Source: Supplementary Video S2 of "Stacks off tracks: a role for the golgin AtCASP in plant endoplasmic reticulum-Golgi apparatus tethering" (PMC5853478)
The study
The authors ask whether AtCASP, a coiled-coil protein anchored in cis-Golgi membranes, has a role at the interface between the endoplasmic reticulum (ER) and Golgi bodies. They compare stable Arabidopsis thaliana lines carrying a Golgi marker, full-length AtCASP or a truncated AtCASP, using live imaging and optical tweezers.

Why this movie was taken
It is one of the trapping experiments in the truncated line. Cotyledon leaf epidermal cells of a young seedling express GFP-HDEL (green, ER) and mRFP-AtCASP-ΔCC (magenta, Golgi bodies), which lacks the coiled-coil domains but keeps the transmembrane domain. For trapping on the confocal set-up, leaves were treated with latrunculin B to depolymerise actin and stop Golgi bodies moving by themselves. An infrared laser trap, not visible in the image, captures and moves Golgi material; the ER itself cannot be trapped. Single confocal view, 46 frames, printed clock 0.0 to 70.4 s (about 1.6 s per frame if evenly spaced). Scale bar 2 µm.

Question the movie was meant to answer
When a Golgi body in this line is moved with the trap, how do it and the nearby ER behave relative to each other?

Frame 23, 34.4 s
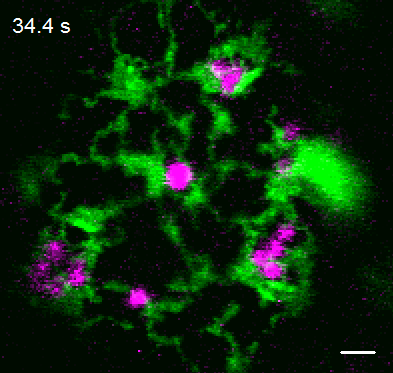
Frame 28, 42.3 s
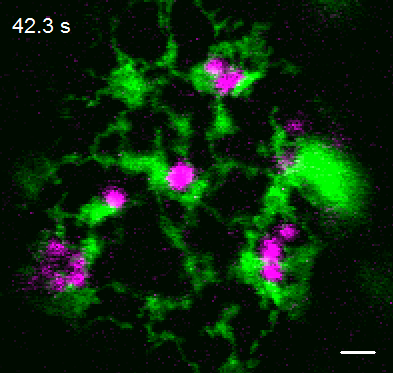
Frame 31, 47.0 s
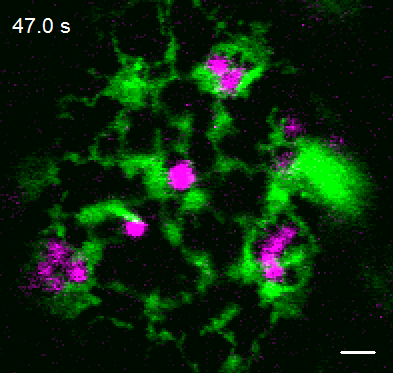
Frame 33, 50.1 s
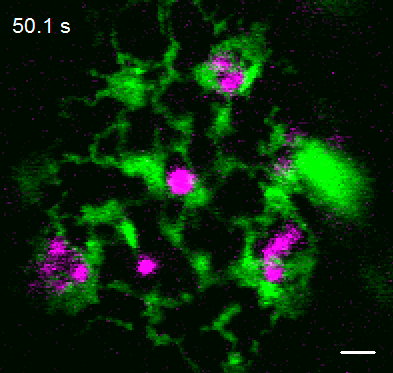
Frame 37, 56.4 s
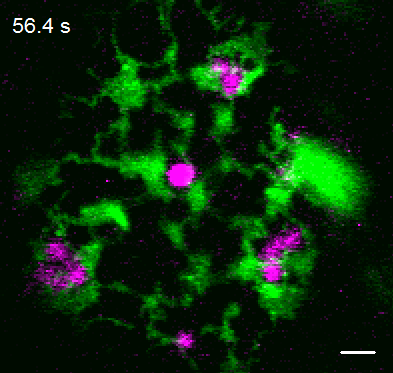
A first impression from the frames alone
The Golgi body gains a force-bearing grip on ER during trapping, and the grip breaks with recoil after about 10 s. Seen: after contact at 40.7 s the sheet's tip goes out with the body, turns back with it and is drawn into a tongue. By 51.7 s the tongue's tip has retreated about 1 µm in one frame while the body moves on. Many other ER contacts (18.8, 34.4, 43.8, 54.8 s) drew out nothing lasting. Inference: tethers can form within seconds without actin even in the truncated line, but only at certain ER sites or on one face of the stack. The phenotype could then be a shortened bond lifetime or less frequent capture rather than simple absence of tethering. The trap was not pulling at its fastest when the link failed, which suits gradual weakening or chance unbinding under load.

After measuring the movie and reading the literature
Dragged Golgi briefly picks up ER, then loses it
In one event in one cell, a Golgi body moved by a laser trap touched a sheet of endoplasmic reticulum, moved its bright rod-shaped part about for roughly 8 to 10 seconds and then lost it; the paper already describes this kind of re-attachment and loss, and what actually held the two together was not tested.

What cannot be tested comes first. This is 1 event in 1 cell, the trap position and force are not shown, and there is no bare-trap control, so the nature and lifetime of any bond are unknown. Capture followed by loss appears in 0 of the 4 other movies.

The event itself is real. At 40.7 s the trapped Golgi body arrives on a small ER sheet at the lower left; over the next six frames the bright part of that sheet goes where the body goes (6 of 6 steps positive, mean cosine 0.85, permutation p only 0.049). It travels about 2.6 µm, against about 0.2 µm of wandering before contact and at most 0.27 µm for one untouched rod. At 51.7 s it has moved 0.97 µm back while the body moves on.

Several details change the story. A compact rod, roughly 1.5 by 0.6 µm, lies in the sheet from the first frame and is largely what moves. It may be a small ER body, which such cells contain, although those are usually about 10 µm long. A gap opened at 43.8 s and closed, and the final gap was open at 50.1 s. Both openings follow fast outward steps of about 1.1 µm/s, which argues against gradual weakening, but two cases prove nothing about load. Retreat was partial, lasting about 15 s. A second strand followed the body from about 19 s and bridged a polygon by 26.6 s, fading at the end, so this was not the only lasting change.

Some measurements count against simple towing. Rod and body steps differ in size, once with the rod moving further; the rod is 24-40 degrees off the body direction during contact; it may have stretched at frame 31; and it shifted 0.6 µm at frame 44-45 with the trap far away.

The best explanation is transient re-attachment through residual tethering. The main rival is the infrared trap pulling the dense rod directly.

In control movie S3 a Golgi body gains a second ER strand while trapped; in full-length S4 the link breaks and later touches pull nothing. New contact is therefore not peculiar to the truncated line.

The paper shows this movie only to 25 s but reports that other ΔCC bodies reconnect for a few microns and break free, and counts such disruptions. A commentary says dragged Golgi can establish new ER contacts. What is left is one undescribed instance with a rod-like handle, worth trapping at the rod with no Golgi body nearby.

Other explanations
1) Trap acts directly on the dense rod, no Golgi-ER bond (about 25%). For: tweezers act on refractive-index contrast, ER bodies are electron-dense, and the rod closes again on the body after the frame-29 gap. Against: the ER is said not to be trappable (background), the rod trails the body, and a faint strand is seen at frame 33. Bare-trap test: cannot be run.
2) Viscous drag or pushing (about 10%). For: unequal step sizes, off-axis rod, gaps, slow relaxation. Against: rod reverses with the body and trails it.
3) Spontaneous ER movement (about 5%). For: a 0.6 µm shift at frame 44->45 with the trap far off. Against: stillness before contact and of the untouched rod.
4) Scan or two-track artefact (under 5% for the whole event). Line switching and rastering could change gaps by perhaps 0.1-0.2 µm (my estimate), not produce a 2.6 µm excursion.
5) Membrane continuity in place of a protein tether: cannot be told apart; the paper leaves it open.

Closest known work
PMC5853478 (source, opened at passages): nearest. Same line and method; reattachment for a few µm, breaking free, repeated disruptions counted. Left as new: this undescribed instance, the rod as the thing moved, and its incomplete retreat.
PMC5853868 (Insight, opened at passages): trapped Golgi 'drag ER tubules and can establish new contact sites at other ER locations'. Differs: no break, no rod.
PMC4809892 (tweezers review, opened at passages): trapped Golgi remodel ER; trapping needs refractive-index contrast.
PMC3947992 (ER body review, opened at passages): rod-shaped GFP-HDEL-bright ER bodies in cotyledon epidermis, about 10 x 1 µm. Differs: no trapping.
PMC7125145 (Miro2): seen in search, not opened. Sparkes et al. 2009 'Grab a Golgi': known only through citations.

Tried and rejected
Automatic tip tracing of the central strand failed in most frames; I used the four where it gave a tip on the strand (13-16) plus corridor occupancy with a control corridor. The rod-points-at-body test came out against simple axial towing (24-40 degrees off in frames 27-32; 1-15 in 33-36). Intensity comparison dropped because green is display-saturated. Drift rejected as a cause. Lifetime, rupture force and bare-trap tests could not be run: one event, no force and no trap position.

